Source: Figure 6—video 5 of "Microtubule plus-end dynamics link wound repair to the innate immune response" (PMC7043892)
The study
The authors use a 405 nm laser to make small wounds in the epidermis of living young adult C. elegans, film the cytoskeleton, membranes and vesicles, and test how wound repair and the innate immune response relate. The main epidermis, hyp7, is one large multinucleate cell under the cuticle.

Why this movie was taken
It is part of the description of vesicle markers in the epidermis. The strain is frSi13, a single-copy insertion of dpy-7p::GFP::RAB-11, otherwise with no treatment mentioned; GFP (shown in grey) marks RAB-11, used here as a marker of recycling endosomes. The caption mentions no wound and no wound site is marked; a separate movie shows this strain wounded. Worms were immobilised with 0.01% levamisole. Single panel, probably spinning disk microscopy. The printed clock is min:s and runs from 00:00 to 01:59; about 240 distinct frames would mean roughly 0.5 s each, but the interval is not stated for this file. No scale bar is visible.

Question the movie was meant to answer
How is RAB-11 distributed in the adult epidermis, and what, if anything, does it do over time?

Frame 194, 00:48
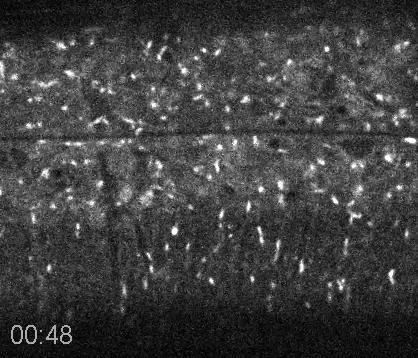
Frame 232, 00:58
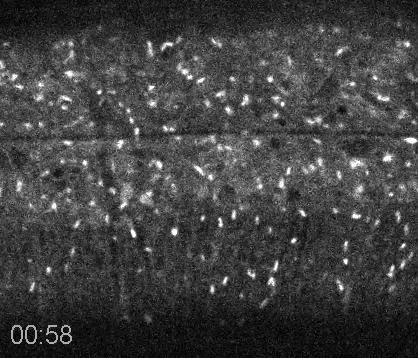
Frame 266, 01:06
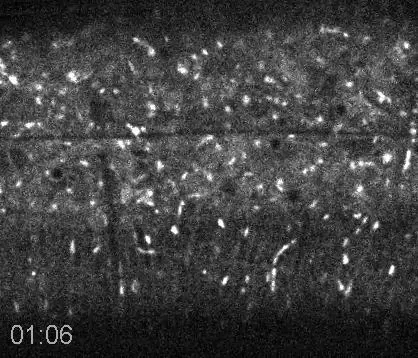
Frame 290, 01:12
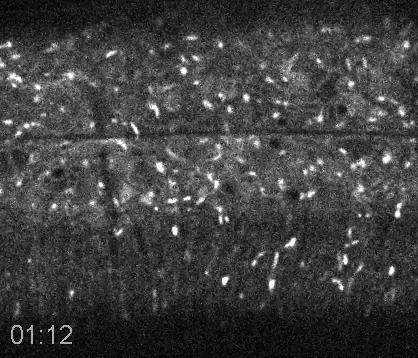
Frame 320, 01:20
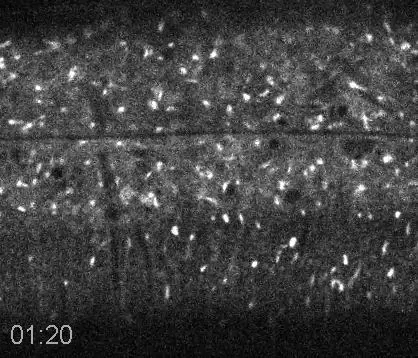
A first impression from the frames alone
A compact RAB-11 body is replaced within seconds by a set of long curved threads around a fixed cluster, which then break up. Seen: a very bright compact body sits beside the hazy cluster at 1:01 to 1:03. By 1:04 several long, thin, curved threads lie around the cluster, including a nearly circumferential rod and an arc. By 1:05 to 1:06 mostly puncta and short pieces remain. This is the most extensive tubule-like episode in the imaged area. Established: recycling endosomes can tubulate and divide. Inference: a sorting compartment first concentrates RAB-11 membrane, then discharges it as tubules along several tracks at once, so recycling here may include abrupt discharge as well as steady budding. Carriers lining up by chance, or a tubular network entering focus, could look similar.

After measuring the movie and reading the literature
A bright body stretches and leaves; one passer-by
In a worm's skin cell one bright clump of recycling membrane stretched into a thin strand and left within about two seconds, while at least one of the other two strands seen beside it had come in from elsewhere, so a burst of many tubes from one clump is not shown.

Hyp7 is crowded with RAB-11 carriers. The question was whether one bright body empties itself abruptly into several tubules.

What could not be tested comes first. There is one plane, one marker and one worm; the only other RAB-11 movie is too slow. No z-stack or microtubule test exists for this event, and the signal balance I could run is inconclusive.

What is seen, once: signal builds beside a stationary hazy cluster from frame 230, stays high at 240-256 and is gone by 264. At frame 238 a thin bridge joins a flank rod to it, so it may have been fed by a neighbour. At 256 it stretches to 19 px; at 258 it is two pieces on a line; then a piece runs down the flank.

Of the three strands at 258, one is traced to the body. One, the rod, is traced to outside: it enters at 252 and slides down its own track. The third, the arc, is undecided. A fragment lies there at 254, before the body empties, but its largest gain (+5,457) falls in the same step as the body's loss (-5,228) and the flank strand's gain (+5,535), and the surrounding total stays flat. That goes against pure coincidence. Over the whole movie these boxes do not co-vary.

The first reader's 'most extensive' holds only locally: 7th of 240 images at this spot, while 95% of images contain a comparable window elsewhere. My earlier, less sensitive detector said otherwise.

Similar departures occur elsewhere: 55 of 536 dwelling tracks meet the rule, 11 with clear loss, about half of the ten I viewed convincing. The reversed movie gives 53 of 547 and 7. Nothing here demands a one-way discharge step; carriers that pause and leave would suffice.

The source paper describes fast RAB-11 vesicles and shows their paths in Fig 6D; its RAB-11 figures show no docking or tubulation. Seconds-long docking and pinching of Rab11 tubules are published for worm intestine and HeLa cells (PMC9359993). This is most likely the same kind of event in epidermis, seen clearly once. Microtubule tracks, fusion, fission and the identity of the cluster are inference.

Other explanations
1. The body feeds two strands, the flank strand and the arc or a short branch to the second cluster. For: the arc's largest gain coincides with body loss, the region total is flat, a branch appears between the clusters at 258, and the local thread score is 7th of 240. Against: an arc fragment precedes the loss; the 'between' box changes by only +540, an ordinary step (47% are larger); the second cluster does not change in that step (-219); over the whole movie, body and arc steps do not co-vary (r = -0.09). About 0.2.

2. All three strands come from the body, as first read. Against: the rod's track starts outside, before the loss. About 0.03.

3. An intact carrier turns from round-looking to rod-like and moves off, with no tubulation. For: RAB-11 carriers often look round or rod-like. Against: two pieces joined by a faint line at 258, residue at the site to about 262. Not separable at this resolution. About 0.13.

4. A network moves into focus locally. Against: the stationary punctum at (230,174) keeps its size, 54-64 px, from 240 to 268, and the image mean is steady, which excludes a whole-field shift but not a local one. About 0.04.

5. Duplicate frames, splice or saturation: excluded.

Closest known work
Nearest: PMC9359993 (FERARI, opened by passages). Rab11 vesicles dock on SNX1 sorting endosomes for seconds and leave, in C. elegans intestine and HeLa; Rab11-positive tubules are sometimes seen pinching off. Same: Rab11, seconds-long dwell, tubular departure. Differs: two markers, other tissue, tested genetically. Left as new: only that a similar-looking event is visible once in clear detail (about 5 by eye) in adult epidermis.
PMC5053806 (opened by passages): motile RAB-5 puncta in this epidermis, both directions; the opened passages do not mention RAB-11 or tubules.
PMC7239482 (opened by passages): recycling tubule fission in worm intestine.
PMC3091875 (opened by passages): dynamin-dependent fission of tubular endosomes in cultured cells.
PMC7043892 (source, opened).

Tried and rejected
My first claim that the arc certainly arrived independently and that gains 'exceed' the loss is withdrawn: the excess is about 1.8 noise SD and the region total is flat. My first claim that the thread length was unexceptional even locally (81st of 240) is withdrawn: that detector missed the arc, and one that finds it gives 7th of 240. Whole-movie correlation of body loss with exit, arc, rod, second-cluster or between-cluster gain: -0.15 to +0.12 at zero lag and -0.21 to +0.07 one image later, so no general coupling, including to the exit track. Detector forward against reversed: 55 against 53, no direction. RAB-5 comparison only indicative. The 7 s from first arrival to loss resembles the FERARI interval, but n = 1 is no test.

